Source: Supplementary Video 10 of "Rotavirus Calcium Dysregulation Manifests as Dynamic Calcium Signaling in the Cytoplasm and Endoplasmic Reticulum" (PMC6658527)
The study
The authors make cell lines and human intestinal enteroids that stably express genetically encoded calcium sensors, infect them with rotavirus, and film calcium over many hours. They also use drugs that block candidate calcium entry routes.

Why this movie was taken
It tests a drug in human intestinal tissue. Differentiated monolayers from human jejunum enteroids express GCaMP6s, a cytoplasmic calcium sensor (green, brighter when calcium rises; the video legend also writes GCaMP5G). Four panels: top left, mock-infected with DMSO (vehicle); top right, mock with 2-APB; bottom left, infected with human rotavirus strain Ito with DMSO; bottom right, Ito with 2-APB. 2-APB (50 µM) is used to block store-operated calcium entry. Infected cells are not marked separately. Widefield epifluorescence, acquired once per minute, 8-19 h post-infection; the printed clock counts from the start of acquisition and runs from 5.0 to 15.9 h, so the movie frames are about 5 min apart. Scale bars 50 µm.

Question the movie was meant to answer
How does cytoplasmic calcium behave over time in mock and infected monolayers, and does 2-APB alter it?

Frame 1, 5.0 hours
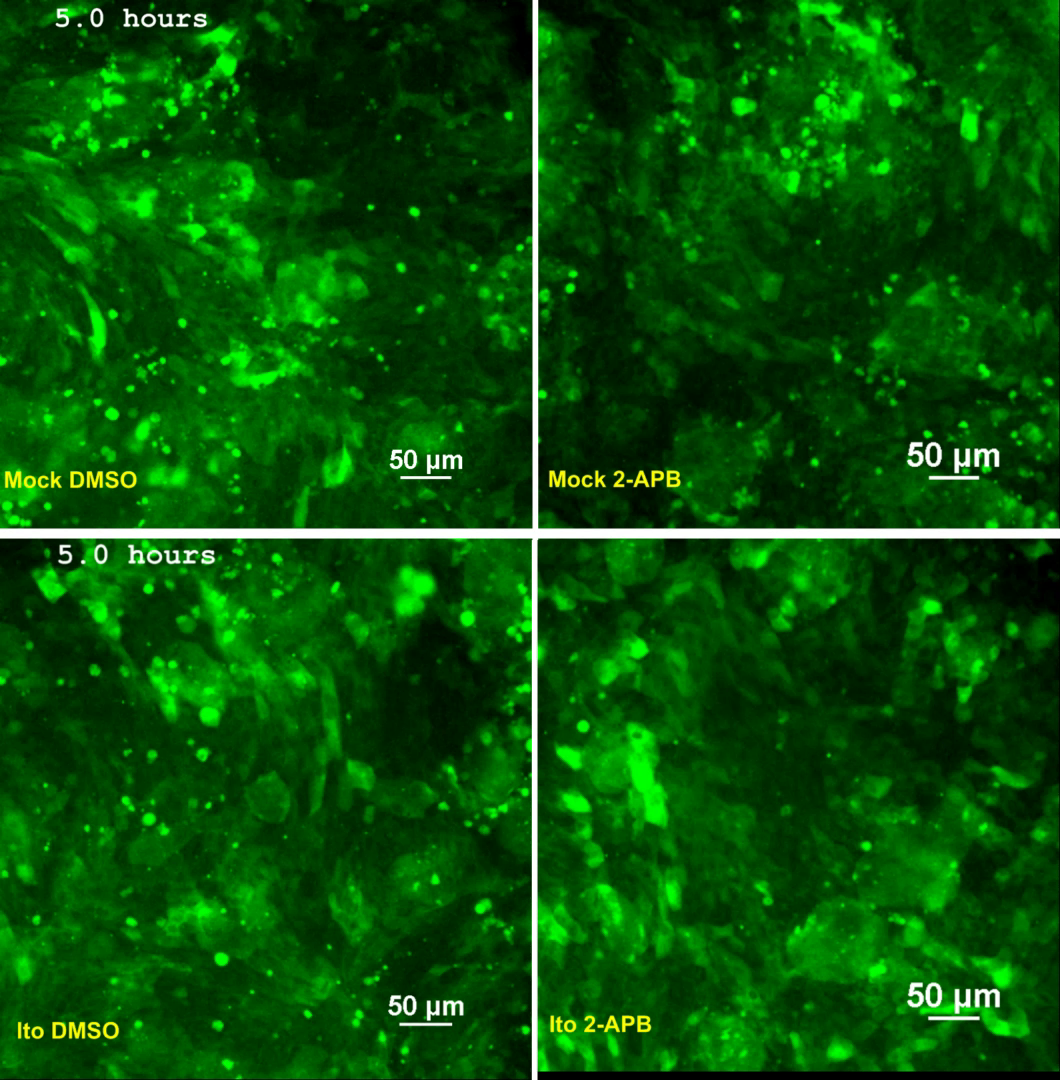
Each panel is a living human jejunal epithelium, differentiated toward the absorptive enterocytes that rotavirus infects. These cells normally keep cytoplasmic calcium low by pumping it out across the plasma membrane and into the ER. When the ER store empties, STIM1 senses the loss and opens Orai channels, which lets calcium in from outside (store-operated entry). In other rotavirus work, the viral protein NSP4 forms a calcium-leaking channel in the ER, which would drain the store and keep this entry switched on. 2-APB tests whether infected cells depend on that route, though it also affects IP3 receptors and some TRP channels, so a reduced signal would not implicate Orai alone.

At this point all four monolayers are patchy in the same way. Spread or elongated cells with dim GCaMP6s lie among scattered brighter cells, and small, intensely bright round bodies appear in the mock panels too. Those bodies are probably extruded or dying cells and fragments, part of normal epithelial turnover, so they cannot be taken as infection. The Ito 2-APB panel has a conspicuously bright cell cluster, but one frame cannot separate raised calcium from high sensor expression or piled-up cells. Infection therefore has no clear signature yet; the test is whether individual cells change their signal over time.

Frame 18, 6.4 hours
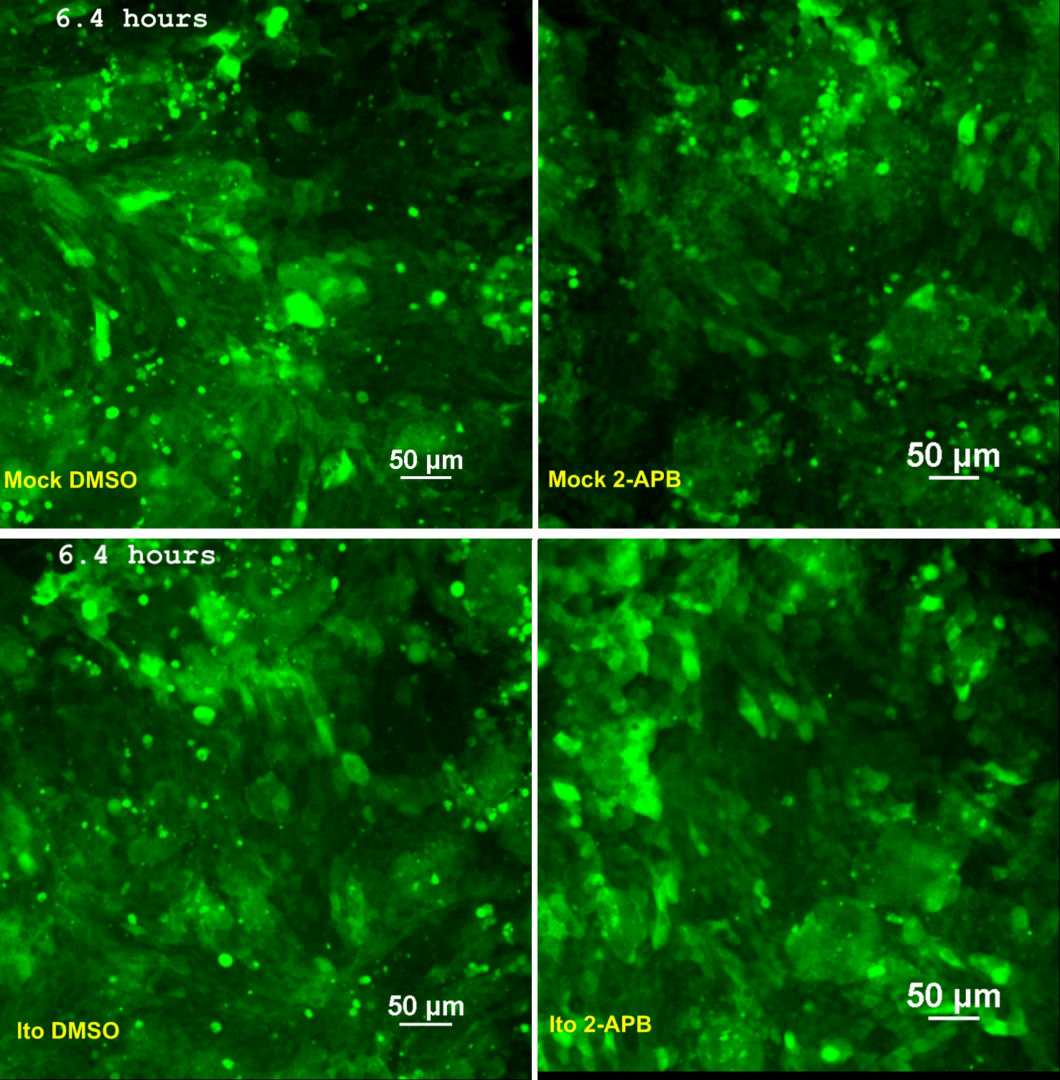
Groups of neighbouring cells in both infected monolayers raise cytoplasmic calcium together and clear it within one frame (about 5 min). In Ito 2-APB, a patch over 250 µm long at one edge fires at 5.7 h, a separate patch about 140 by 210 µm at the opposite edge at 6.1 h, and scattered cells near a third edge, plus a cluster of elongated cells, rise less strongly at 6.4 h. In Ito DMSO, edge groups fire at 6.0 and 6.1 h, then a corner sheet at least 110 by 140 µm, cut off by the field, saturates GCaMP6s at 6.3 h. Such fast recovery means pumps work in these cells and rules out changing sensor expression as the cause. Shared timing suggests a signal passing between cells. In other rotavirus work, infected cells release ADP, which triggers P2Y1 receptors and ER calcium release in neighbours (PMC10790754). That is a plausible source here, but frames 5 min apart cannot show an origin or direction.

2-APB has therefore not abolished calcium signalling. The conspicuous cluster seen earlier stays bright, so its cause remains open. Mock DMSO cells brighten only singly or in small clusters, and mock 2-APB stays quiet, so multicellular patches are confined to the infected panels so far.

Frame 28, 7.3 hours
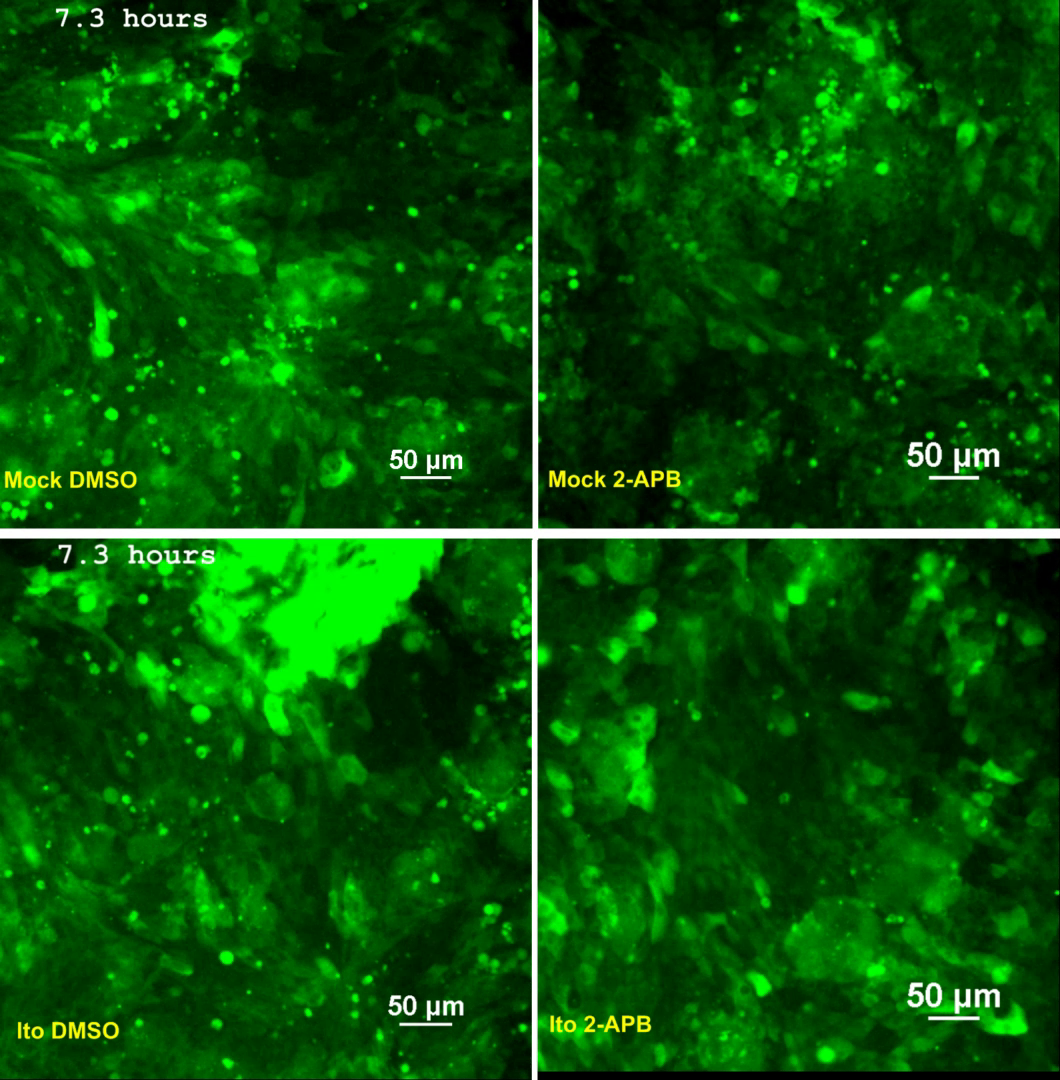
The Ito DMSO monolayer produces large, coordinated calcium rises that partly return to earlier territories. At 6.8 h cells brighten at one edge, along another, and in the corner that saturated at 6.3 h, and all are back to baseline by 6.9 h. At 7.3 h a sheet of neighbouring cells roughly 190 by 240 µm saturates GCaMP6s, having been near baseline one frame earlier. That reach and speed fit an intercellular calcium wave, probably carried by ADP from an infected cell, with store release and perhaps Orai entry raising calcium in each responder. The corner's return suggests a persistent source near or beyond the field edge, though with this sampling the source and direction stay hidden.

In Ito 2-APB, the grouped response at 6.4 h fades by the next frame. Single cells flicker until 7.2 h, when a corner patch about 100 µm across, cut off by the field, saturates and clears by 7.3 h. Its conspicuous cluster also dims, so part of that brightness was raised calcium. The smaller responses are consistent with the drug limiting waves, but the interval is short.

Mock DMSO activity stays local: mid-monolayer cells flash repeatedly and dim. Mock 2-APB remains largely quiet, although one bright elongated cell fades.

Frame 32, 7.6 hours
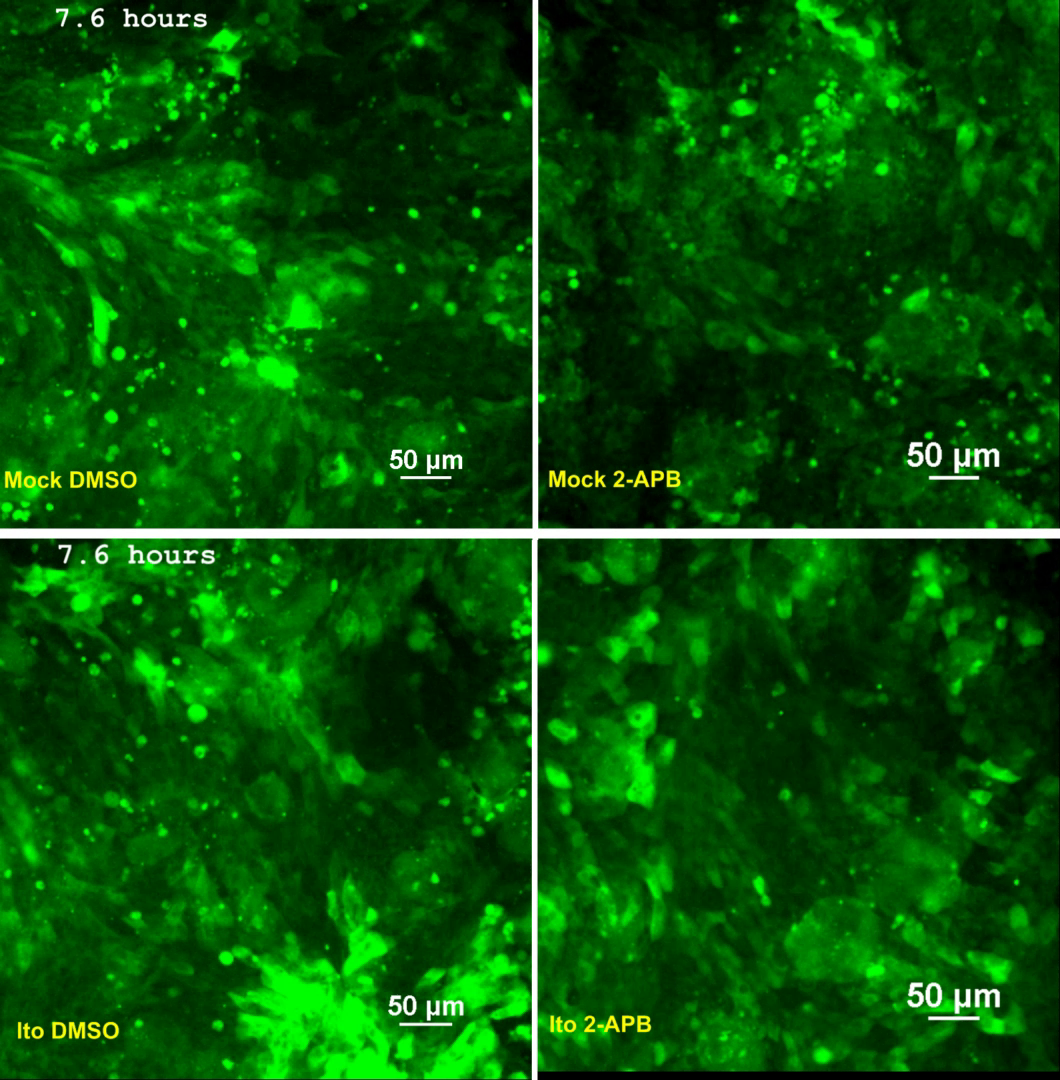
The infected DMSO epithelium is now signalling in repeated bursts, and the same territories respond again within minutes. The sheet that saturated GCaMP6s at 7.3 h is back to baseline one frame later. An overlapping area brightens again at 7.4 h while a second group lights up far across quiet tissue. Both clear by 7.5 h, and the second territory responds again at 7.6 h over a wider area, about 160 by 285 µm. Separate, recurring territories suggest at least two persistent sources, probably infected cells releasing ADP repeatedly. Responders must recover quickly, so SERCA probably refills their stores between bursts, perhaps helped by Orai entry.

2-APB still does not prevent grouped responses: the Ito 2-APB corner that fired at 7.2 h saturates again, over a wider area, just after 7.3 h and clears by the next frame. A territory can thus fire twice within about 10 min under the drug, so stores there either refill without full Orai entry or were not emptied.

In mock DMSO, mid-monolayer cells flash repeatedly and a few cells nearby brighten by 7.6 h, without recruiting a sheet. Mock 2-APB stays quiet.

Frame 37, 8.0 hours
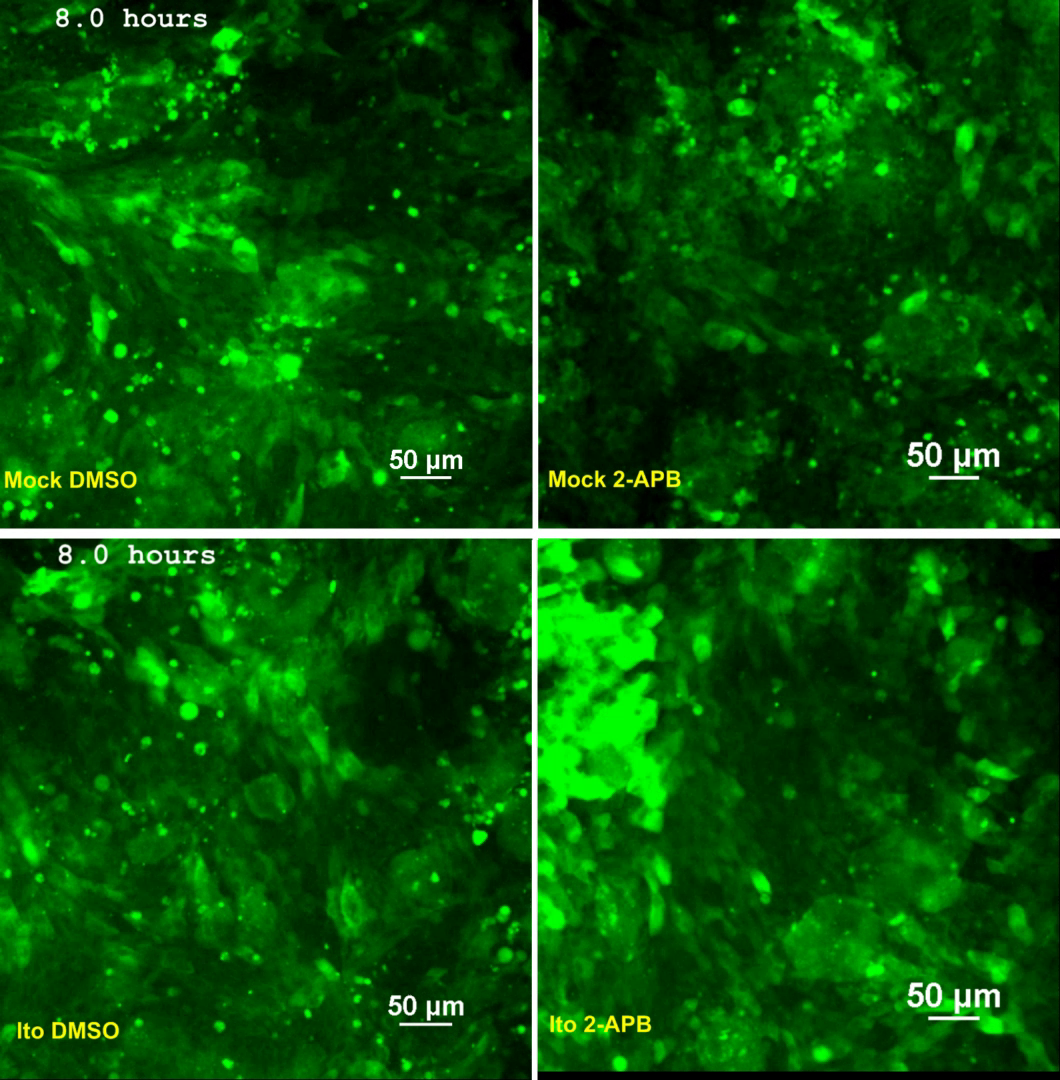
Both infected monolayers keep firing brief calcium waves, and 2-APB still does not stop a large one. In Ito DMSO, the second territory recovers by 7.7 h. At 7.8 h cells across about 260 by 310 µm beside a dim area brighten, with a saturated core, and recover by the next frame, when only a small group elsewhere is bright. This wave partly overlaps the areas that fired at 7.3 and 7.4 h but is centred farther into the tissue, so it could come from the same source reaching different cells or from another infected cell releasing ADP.

Ito 2-APB stays near baseline until 8.0 h, when a sheet about 325 µm long, cut off by the field edge, saturates around the earlier conspicuous cluster. Its length rivals the vehicle-treated waves, although its visible area is smaller, so the drug sets no obvious limit on reach. The initial rise probably comes from ER stores, which would need little Orai entry; incomplete block is also possible. Saturation hides any reduction in peak.

In mock DMSO, the mid-monolayer cells dim, one flashes at about 7.9 h, and no sheet is recruited. Mock 2-APB shows only an isolated cell brightening.

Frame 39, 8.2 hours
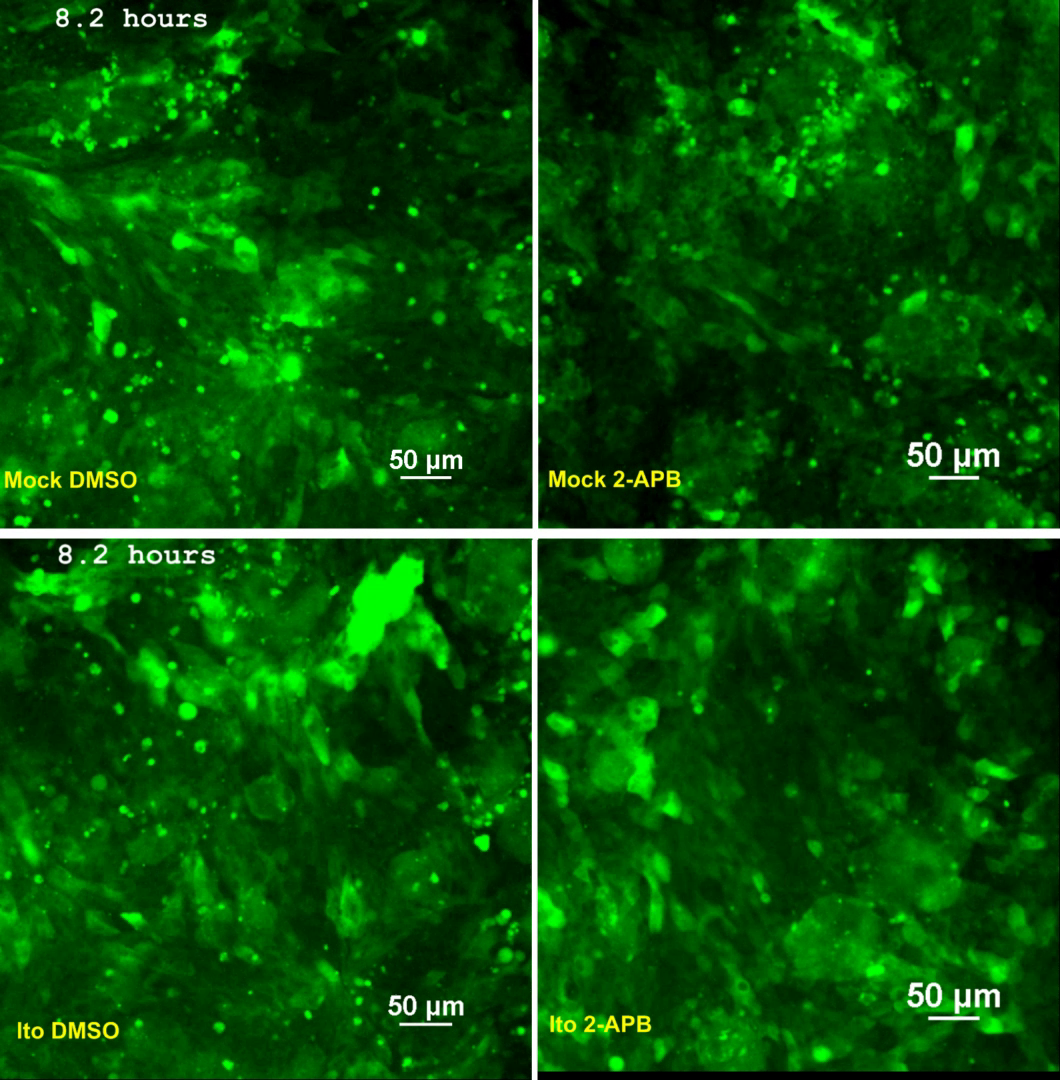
The 2-APB-treated infected cells clear their large calcium load within one frame, about 5 min. The sheet that saturated GCaMP6s at 8.0 h is near baseline by 8.1 h, leaving only the persistent cluster and a few cells moderately bright. SERCA and plasma-membrane pumps therefore still work under the drug. If Orai entry normally prolongs each response, its block could shorten these transients, but this sampling cannot show that, since vehicle-treated waves also vanish within a frame.

Ito DMSO keeps firing from changing places. A small group at the tissue edge brightens at 8.1 h and dims, then a compact group about 100 µm long saturates beside the dim area at 8.2 h. Its neighbours rise less, including a slender cell reaching into that area, so some cells there are alive and responsive. This graded response fits a messenger such as ADP weakening with distance, or a wave caught while spreading or fading.

Mock DMSO recruits no group; in mock 2-APB a single elongated cell brightens modestly.

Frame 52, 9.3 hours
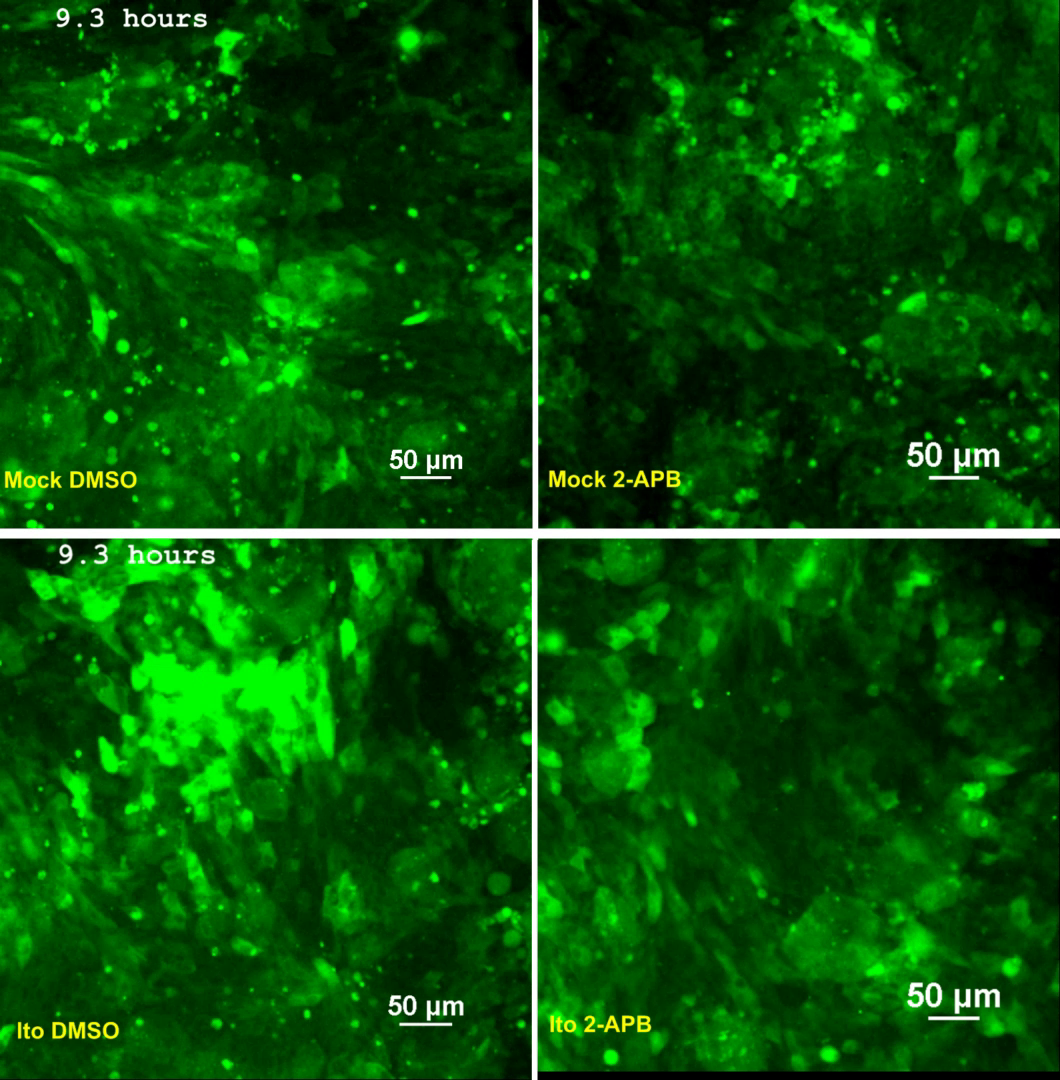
The infected, vehicle-treated epithelium fires the same territory twice, about 40 min apart. In Ito DMSO the 8.2 h group recovers by 8.3 h, and the slender cell in the dim area fades with it, so it did respond. A small edge group fires at 8.4 h. At 8.6 h cells across roughly 190 by 260 µm saturate GCaMP6s and clear within a frame, and at 9.3 h a sheet covering nearly all of that area, and more around it, fires after a lull. The 7.8 h wave occupied the same ground, so a persistent source there, probably an infected cell, is likely. Isolated bright cells lie beyond the 9.3 h core among unresponsive neighbours. That pattern fits an extracellular messenger such as ADP reaching cells of differing sensitivity better than strict cell-to-cell spread. The lull may reflect a pausing source, or P2Y1 recovery and store refilling in responders; brief waves could also fall between frames.

Ito 2-APB fires only small groups: one about 60 µm across, with a separate elongated cell, at 8.5 h, another at the tissue edge at 8.7 h, and a small patch at 9.1 h. This could mean restricted spread, but the 8.0 h sheet argues against a consistent limit.

Mock DMSO brightens locally and in single cells; mock 2-APB stays quiet.

